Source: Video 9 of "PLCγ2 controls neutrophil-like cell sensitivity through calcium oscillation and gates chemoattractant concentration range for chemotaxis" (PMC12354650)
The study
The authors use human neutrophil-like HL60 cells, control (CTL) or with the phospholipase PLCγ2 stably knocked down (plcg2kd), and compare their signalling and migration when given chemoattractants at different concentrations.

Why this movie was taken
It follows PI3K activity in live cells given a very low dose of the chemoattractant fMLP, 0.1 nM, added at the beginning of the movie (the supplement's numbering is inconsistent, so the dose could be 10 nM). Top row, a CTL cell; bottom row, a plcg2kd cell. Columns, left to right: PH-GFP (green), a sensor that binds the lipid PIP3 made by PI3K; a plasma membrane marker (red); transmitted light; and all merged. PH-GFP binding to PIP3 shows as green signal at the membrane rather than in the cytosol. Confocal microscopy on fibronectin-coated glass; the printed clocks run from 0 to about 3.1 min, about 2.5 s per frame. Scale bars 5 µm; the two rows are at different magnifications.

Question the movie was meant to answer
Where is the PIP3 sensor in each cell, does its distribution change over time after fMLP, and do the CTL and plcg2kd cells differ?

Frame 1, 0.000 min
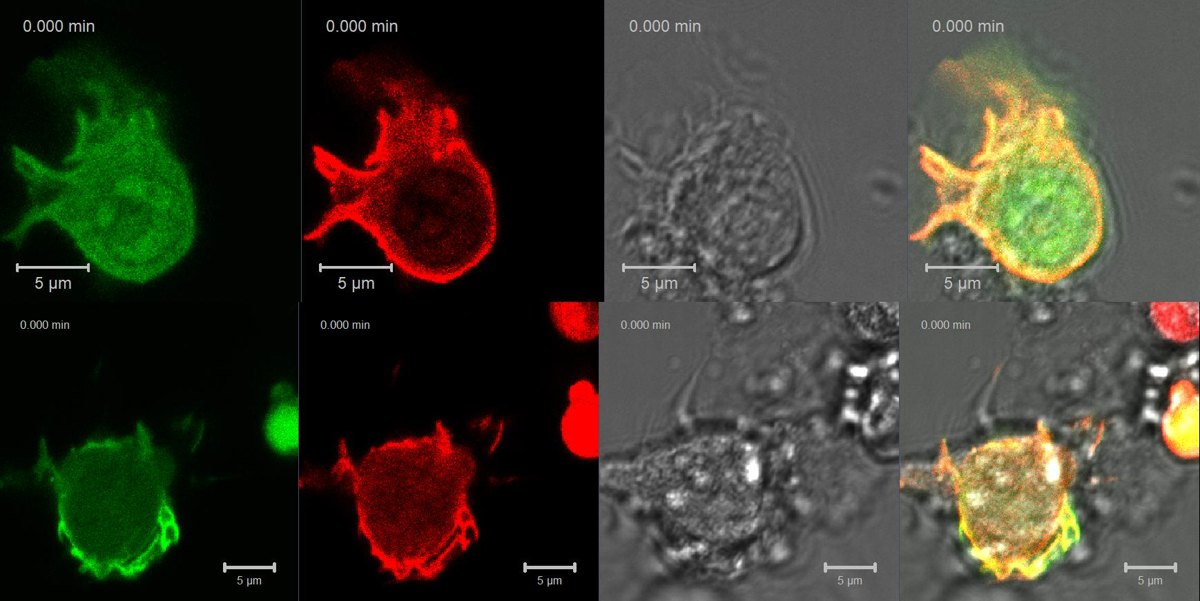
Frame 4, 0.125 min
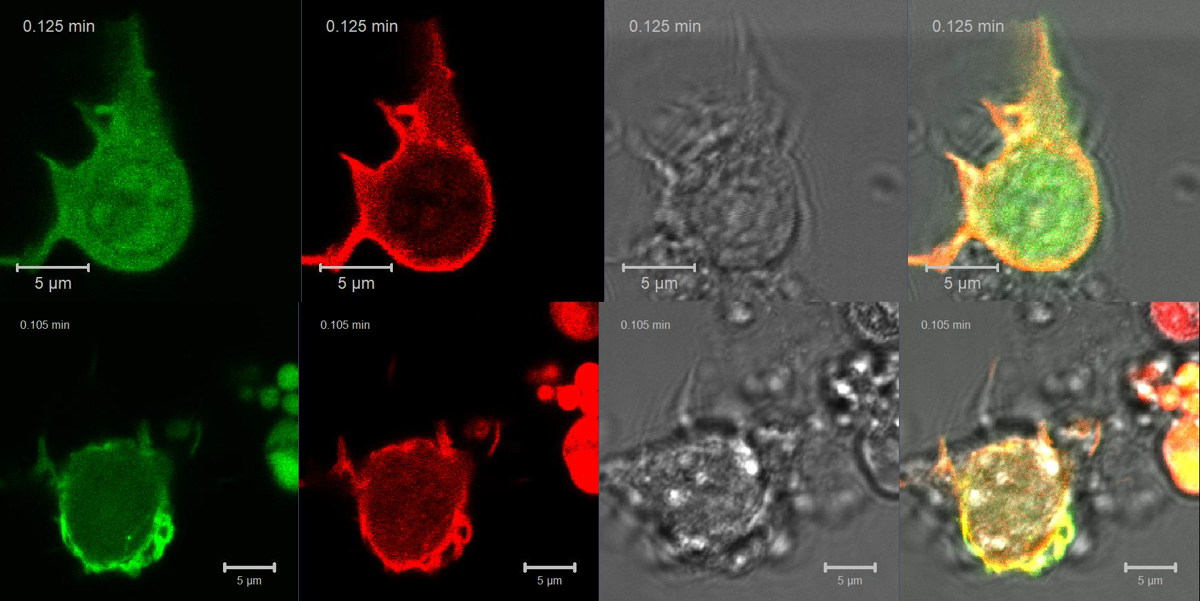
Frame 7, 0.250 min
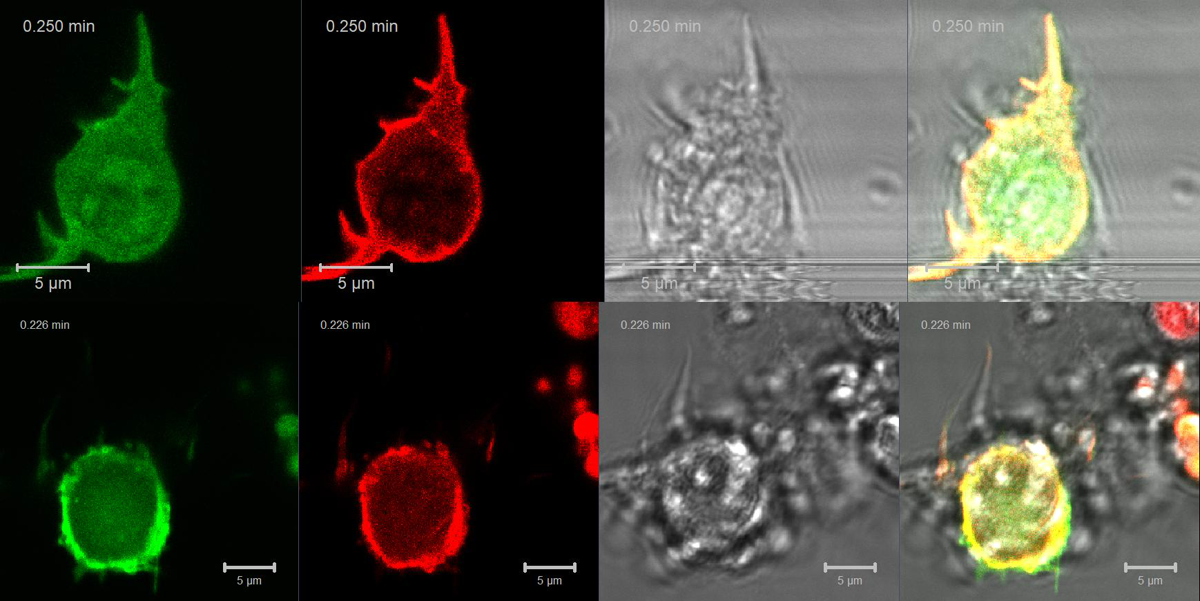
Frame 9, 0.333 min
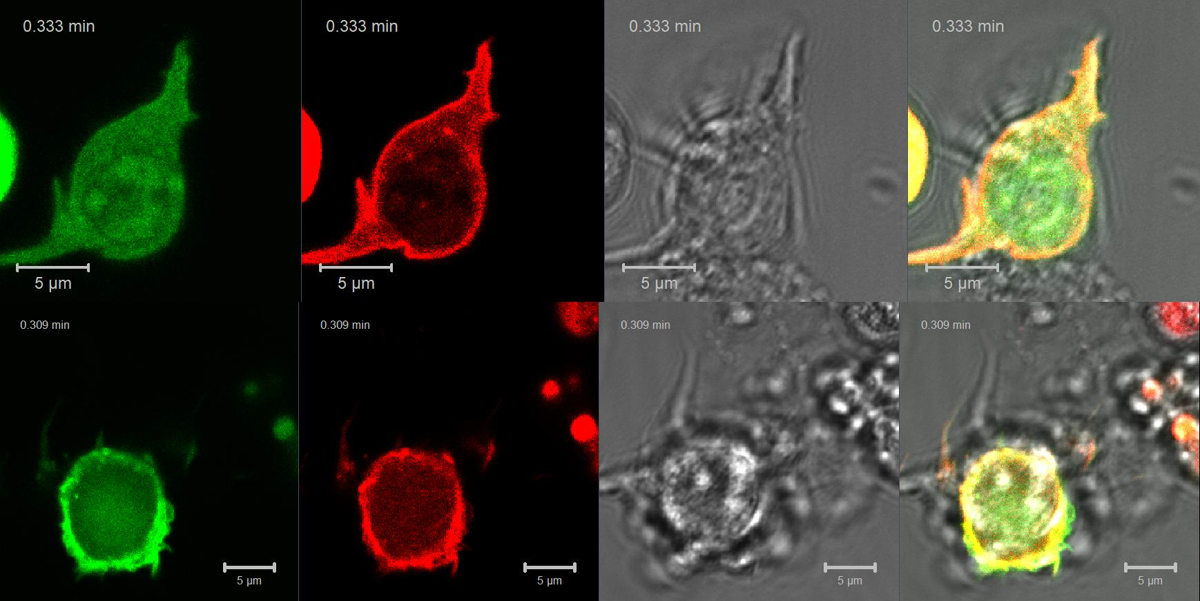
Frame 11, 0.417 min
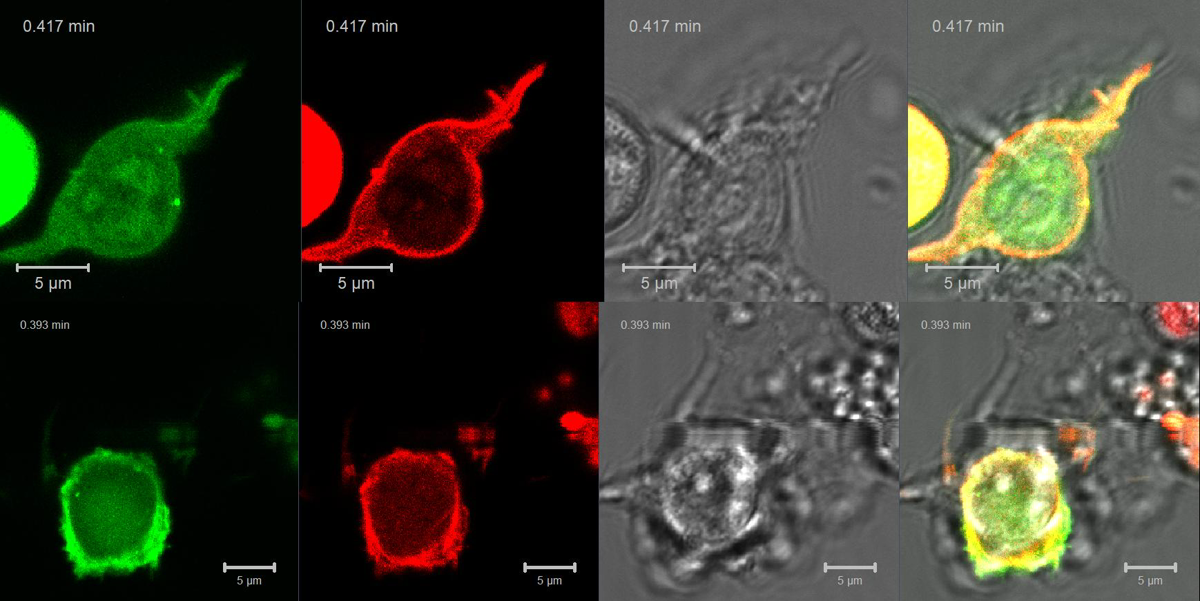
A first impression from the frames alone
PIP3 sensor is already on the plcg2kd membrane, strongest on one side, before any fMLP response could be seen. Frames: in frame 1 PH-GFP outlines the plcg2kd border and exceeds the membrane marker along one ruffled side, while the CTL sensor fills the cytosol and nuclear region. The notes put the plcg2kd rim at about twice its interior, with no clear rise after the likely addition. Knowledge: PLCγ2 and PI3K share PIP2, and PLCγ2 acts through calcium and DAG. Inference: this cell may be in a primed or spontaneously active PI3K state, so the difference would lie in resting tone rather than in a response to a trace of fMLP. Fluid disturbance, earlier exposure or adhesion could give the same picture, and the companion plcg2kd cell reportedly starts without the rim.

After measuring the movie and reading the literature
PIP3 sensor already at the border at start
In one of the two PLCγ2-knockdown cells filmed with this sensor, the PIP3 marker already lines most of the cell edge in the first frame, while neither control cell shows this; the paper's own figure prints the same cell, and the other knockdown cell starts without the rim.

Tests the cause would need (unstimulated runs, vehicle, PI3K inhibition, receptor block, PLCγ2 rescue) are not in the material opened. The one replicate available went against a general claim: 1 of 2 plcg2kd PIP3 cells starts with a rim, and 0 of 2 control cells do.

For the one cell, the observation holds. In frame 1 the sensor at the edge is about twice the interior over four fifths of the border. Twelve settings of the edge finder give 2.0-2.1 for this cell and 1.04-1.20 for the control; placing the edge by the membrane marker gives 1.75 against 1.04. The measure can see a real response: the Video8 control rises from 1.11 to 2.43 after 10 nM fMLP.

Two details are weaker than first reported. The lower side is brightest, but in frame 1 its excess over the membrane marker is only about 1.3-fold by the stricter measure, and the control varies as much around its border. Folded membrane may therefore explain much of the initial sidedness. And 'no clear rise' is not upheld: over frames 1-6 the lower edge gains sensor relative to marker and interior while the interior is steady. That is after the disturbance in frame 2, so it could be a response, continuing ruffling or, in part, marker fading. From frame 6 to 8 the interior nearly doubles, the cell section shrinks and the edge saturates. That step looks like rounding or focus, not sensor leaving the cytosol.

Frame 1 is probably before delivery: the paper labels it 0.0 s. No dye proves it.

A spontaneously active PI3K state fits this cell. The paper reports resting sensor at protrusions as more pronounced after knockdown and plots somewhat more active Ras at time 0. The group's review describes raised basal Ras and active protrusions after loss of CAPRI. But ordinary variation between ruffling cells fits nearly as well, since actin enrichment at the edge is also present in a control cell at the start of Video10, and serum or adhesion priming is open.

The finding is largely in print: Fig 4C shows this cell with arrows on the rim at 0.0 s. What remains is a caution. Figures 4B and 4D divide each cell by its own starting value, so they cannot show whether starting PIP3 differs. Unnormalised edge/interior values from many unstimulated cells would settle that.

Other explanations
(a) Ordinary cell-to-cell variation in ruffling, unrelated to genotype, about 40%. For: 1 of 2 plcg2kd cells; F-tractin edge enrichment at frame 1 also occurs in the Video10 CTL cell (edge/core 2.0 v plcg2kd 2.5). Against: the paper's statement of a genotype tendency.
(b) Folded membrane raising sensor and marker together: likely contributes to the sidedness in frame 1. For: stricter bottom/top sensor/marker contrast is only about 1.3-fold, and CTL varies as much. Against as a full account: a diffuse sensor at folds would not give an edge twice the interior; CTL folds give about 1.1.
(c) Earlier ligand, serum or adhesion priming, about 15%; cells were in 10% FBS medium on fibronectin. Untestable here.
(d) Display gain or saturation, under 10% for the rim. Gains differ between rows, but edge/interior within green does not need matching gain, and only 6% of green rays saturate.
(e) PIP2 sparing rather than calcium-CAPRI-Ras: about 10%; no test here separates them.
Rivals overlap and do not sum to 1.

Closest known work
Nearest: PMC12354650 (source, opened). Same cell and same qualitative statement; new here are only edge/interior numbers and the 1 of 2 count.
PMC9630474 (same group's review, opened, passages read): capri-kd HL60 cells have increased basal Ras and very active protrusions. Same proposed pathway; different gene and readout, not resting PIP3.
PMC4739120 (opened, passages read): PIP3 reporters polarise spontaneously in mouse neutrophils under uniform fMLP, dependent on PI3Kγ and Ras. Ligand is present; not a PLCγ2 study.
PMC2518103 and PMC6432713 (search openings only, not opened): synthetic PI3K activation polarises HL-60 cells; spontaneous Ras excitation drives PIP3 patches in Dictyostelium.

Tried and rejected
A mask-based rim band: the mask overshot the edge and took in neighbours; replaced by edge rays, then by marker-located edges. Cross-row brightness and interior-normalised marker ratios: gains differ and the plcg2kd red interior is bright. Video8 plcg2kd marker ratios: 94% of red rays saturate. My fixed central-ROI depletion measure fell from 0.89 to 0.68 at frame 8, opposite to translocation, but the ROI overlaps the nuclear region, so it does not test Fig 4D. F-tractin in Video11 CTL gave 1.02 although an edge is visible, because the mask overshoots the cell; not used. Ratios after about frame 24 were not used (spreading, fading). My earlier statement that bottom exceeds top beyond membrane folding was too strong and is withdrawn for frame 1.

